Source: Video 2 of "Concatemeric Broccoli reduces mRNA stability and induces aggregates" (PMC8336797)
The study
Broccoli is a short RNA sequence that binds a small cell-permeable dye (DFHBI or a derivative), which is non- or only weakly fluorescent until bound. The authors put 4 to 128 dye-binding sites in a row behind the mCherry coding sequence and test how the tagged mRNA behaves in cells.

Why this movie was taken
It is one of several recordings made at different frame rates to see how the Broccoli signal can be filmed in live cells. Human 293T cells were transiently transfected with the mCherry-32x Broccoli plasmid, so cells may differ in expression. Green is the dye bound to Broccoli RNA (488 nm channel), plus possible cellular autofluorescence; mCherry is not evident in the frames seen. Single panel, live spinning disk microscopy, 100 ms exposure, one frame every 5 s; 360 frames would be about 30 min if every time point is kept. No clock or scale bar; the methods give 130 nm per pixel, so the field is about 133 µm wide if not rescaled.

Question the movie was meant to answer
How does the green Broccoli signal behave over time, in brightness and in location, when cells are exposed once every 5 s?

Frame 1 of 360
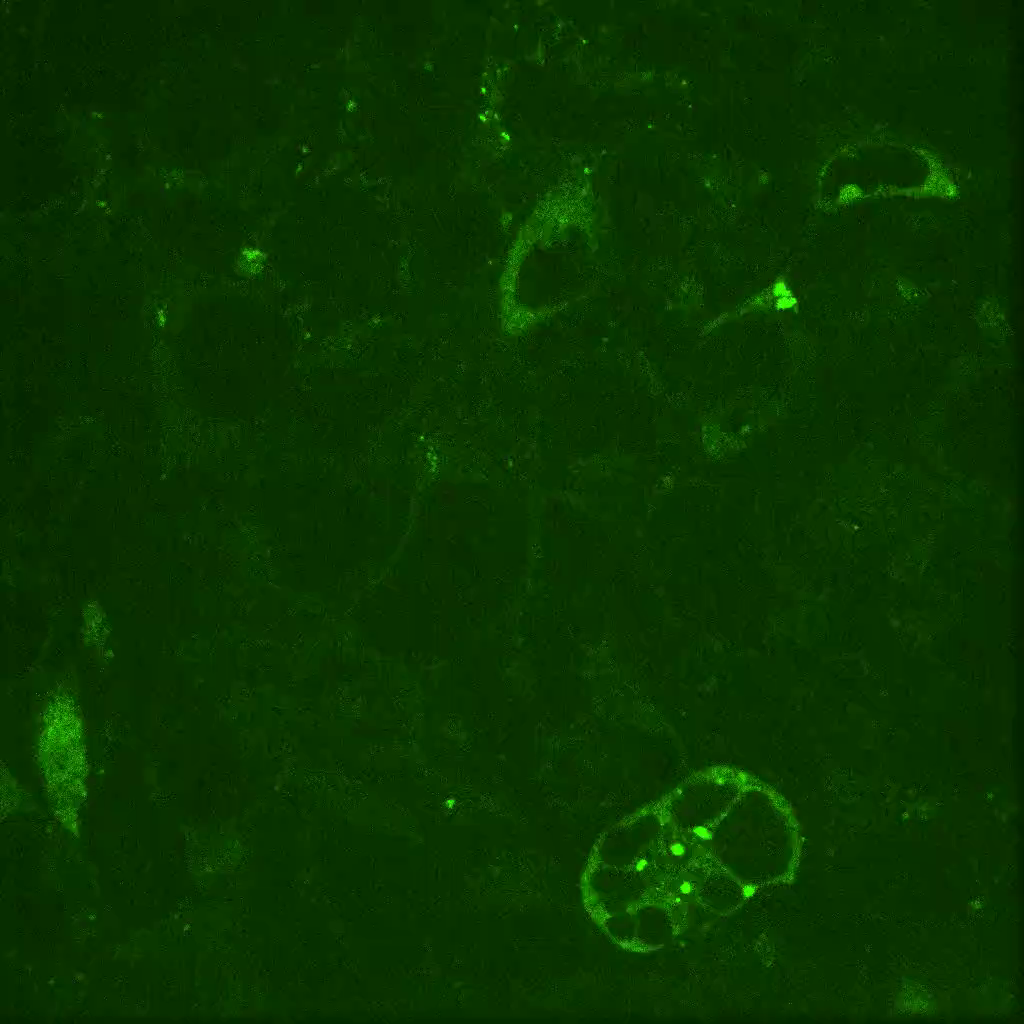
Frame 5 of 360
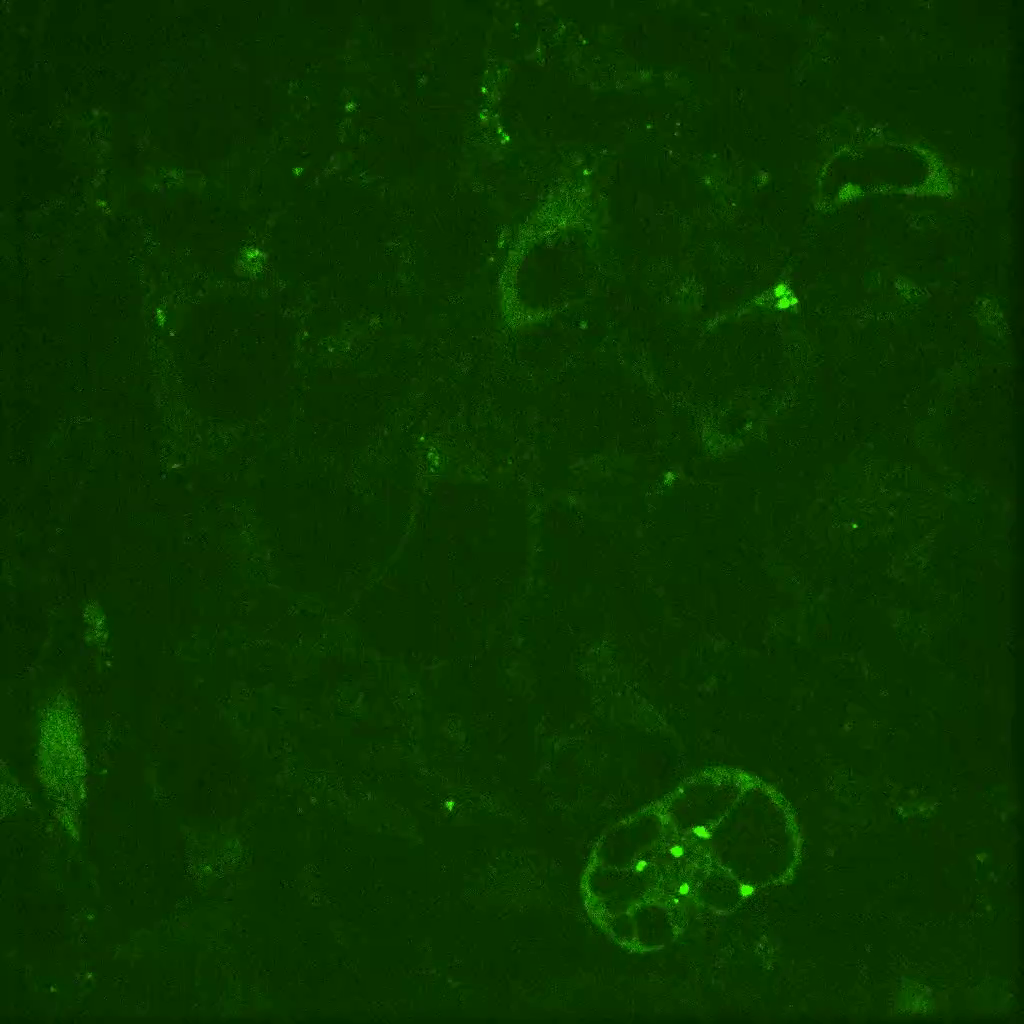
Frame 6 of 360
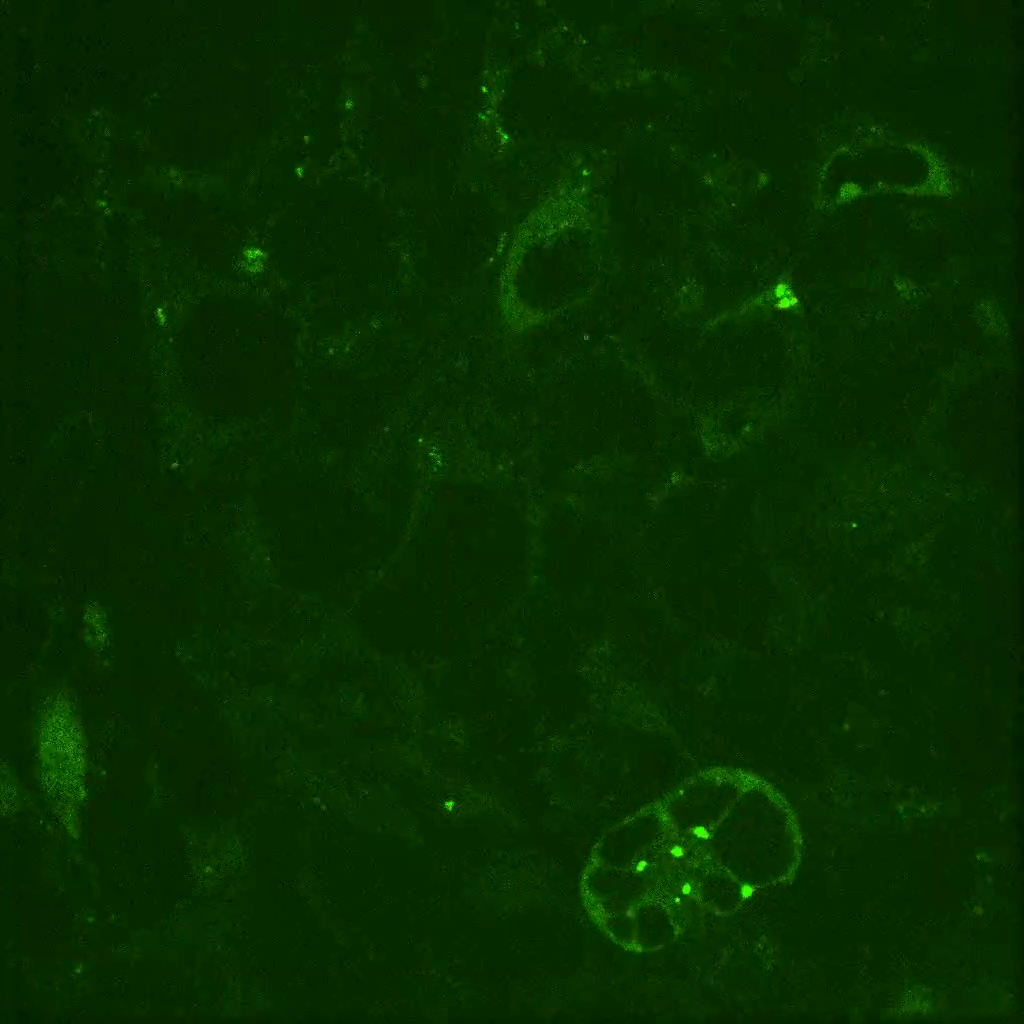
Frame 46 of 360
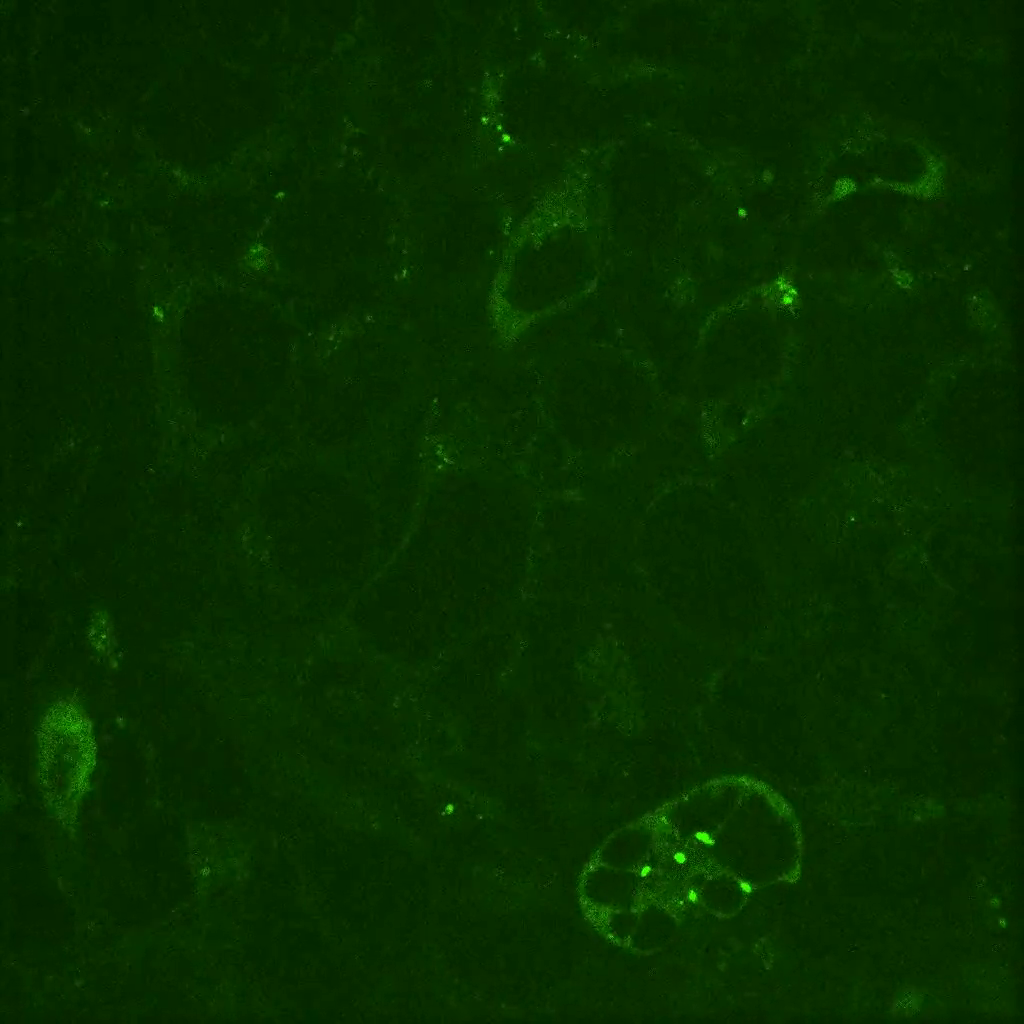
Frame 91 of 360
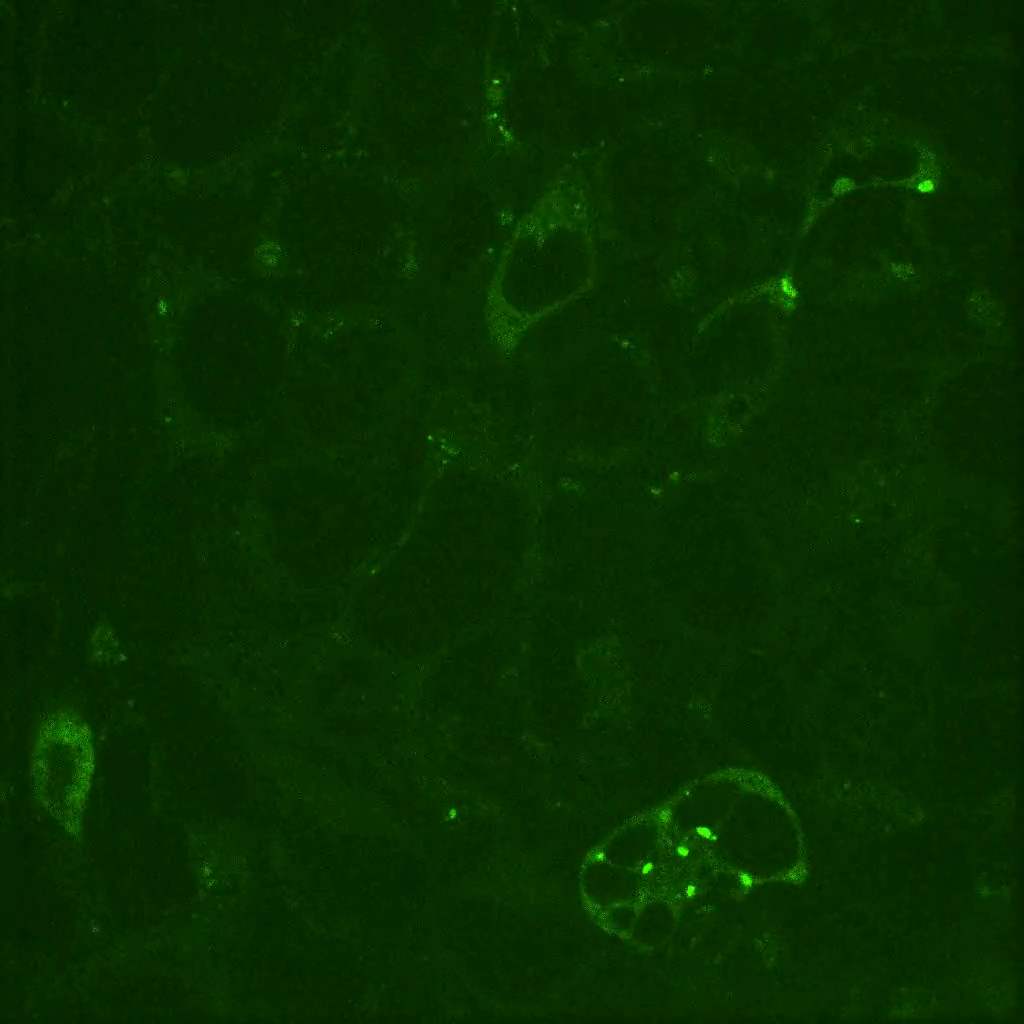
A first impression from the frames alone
Two kinds of bright body that seem to differ in light response. Notes on the companion recording say continuous exposure darkened the large foci almost completely, while the isolated spot kept more than half its light. Here the large foci are bright again in frame 1, and the three inner ones stay bright to frame 360 as diffuse signal falls. Loss followed by recovery suggests exchangeable dye, as known for Spinach-type aptamers; resistance to light suggests autofluorescence. Dye held by RNA clusters, protein aggregates or vesicles would all recover, so this does not identify RNA. Light response could become a label-free way to sort true from false puncta.

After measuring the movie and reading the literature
Large bright bodies bleach, then return
In cells carrying a Broccoli-tagged RNA, nine of nine large green bodies that were followed lost most of their light under steady exposure and were bright again in the next recording, while a nearby small spot hardly faded; the authors already used such fast bleaching to recognise Broccoli-expressing cells.

No film here has untransfected cells, dye washout or an RNA probe, so no body can be called RNA or autofluorescence on this evidence alone.

What is seen is clear for the named bodies. S1 and S2 show the same cells; S1, under continuous light, came first. In S1, nine of nine large foci in and beside the vacuolated and crescent-shaped cells fall to 13% or less of their starting light. In the first S2 frame, eight of nine are back at 85% or more, and the ninth at 62%. Three inner foci stay bright to the end, though clipping hides any slow change. Diffuse signal falls and returns in four of four regions. The isolated spot hardly fades (99 to 96 grey levels) and is brighter in S2 (152), which simple irreversible bleaching does not predict and a gain or focus change might explain.

Does this divide bright bodies in general? Of 120 detected maxima in S1, 64 lose more than 85%, 42 keep more than 30%, and 14 lie between; 53 of the 64 regain at least half. S3, another field, gives 17, 12 and 0 of 29. But a stricter test cut against a broad claim. Many fast maxima are peaks on diffuse cytoplasm, 33 of 64 in one cell. Among 46 compact spots in S1 the split is 12 fast, 11 intermediate and 23 slow, the end fractions are no longer clearly two-peaked, and only 4 of 12 fast spots regain half their light; some may have moved. Compact spots in S3 still separate (14, 0, 6). The resistant class is also mixed in S2: 11 of 42 brighter, 19 dimmer than at the end of S1.

The best explanation for the large foci and diffuse signal is Broccoli-bound dye that is damaged by light and replaced. Once unclipped, foci and cytoplasm fade at similar rates. A reversible dark state, or dye held by protein or vesicles, is not excluded. Resistant bodies are plausibly autofluorescent, but that is inference.

The idea is already in the source. The authors attribute recovery to dye exchange and picked Broccoli cells from autofluorescence by 'rapid bleach-behavior', pausing 30 s. The nearest outside work bleached autofluorescence and then pulsed a 32-repeat Spinach array in bacteria every 5 s; exchange is reviewed elsewhere. Figs 1, 2, 3, 7 and S1-S3 contain no bleaching plot. Only body-by-body numbers are left as new, and they do not yet make a sorting method.

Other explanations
1. Recovering dye held by protein aggregates or vesicles, not RNA: not excluded, about 15%. For: same optics. Against: mCherry-only and 4x cells in Fig 2B show no such aggregates (stills only).
2. Reversible dark state rather than dye exchange: not separable, about 15%; no frame falls in the S1-S2 pause.
3. Movement or focus mimics loss: rejected for the large foci and diffuse regions, which darken and return in place, but open for small compact fast spots, of which 8 of 12 do not regain half their light.
4. Display rescaling mimics recovery: rejected as sole cause, since median change is +0.81 of start in the fast class and -0.06 in the slow class; a modest gain change is possible, because the isolated spot rises.
5. Continuous spread of rates (the stated refutation): disfavoured for all 120 maxima and for S3, not excluded for compact spots in S1, where 11 of 46 are intermediate.
6. Clipping mimics slower bleaching of foci: true early (tau 34 against 6 frames over frames 1-5, 74% of pixels clipped in frame 1), gone later.

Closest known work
PMC8336797 (source, opened): same fast-bleach-and-recover logic against autofluorescence, per cell; no measurement per body.
PMC4661537, 32-repeat Spinach array in E. coli (opened), nearest outside the source: bleaches autofluorescence with 10 s continuous light, waits 10 s, then pulses at 0.2 Hz so Spinach rebinds dye. Same principle; differs in organism, aptamer and aim.
PMC5795994, review (opened): DFHBI isomerises under light, exchanges rapidly and is better imaged by pulses.
PMC9373304 (opened): uses bleaching kinetics to separate probe from autofluorescence, with other dyes.
PMC8933551, PMC5645393 (not opened, abstracts): kinetic label discrimination.
Left as new: only body-by-body numbers in these two fields, which are not clean enough to establish a sorting method.

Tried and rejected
Compactness test on all detected maxima: weakened the general two-class claim in S1. Link between fast loss and bleaching surroundings: withdrawn, AUC 0.41 for compact spots. Slower bleaching of dense foci than of cytoplasm: vanished once unclipped frames were compared. Recovery as chance overlap: shifted-site control 7 against 55. Hidden repeated frames in the main movie: none found; S4 is about 42 distinct images repeated 7 times each. S4 as a recovery test for S3: rejected by order.

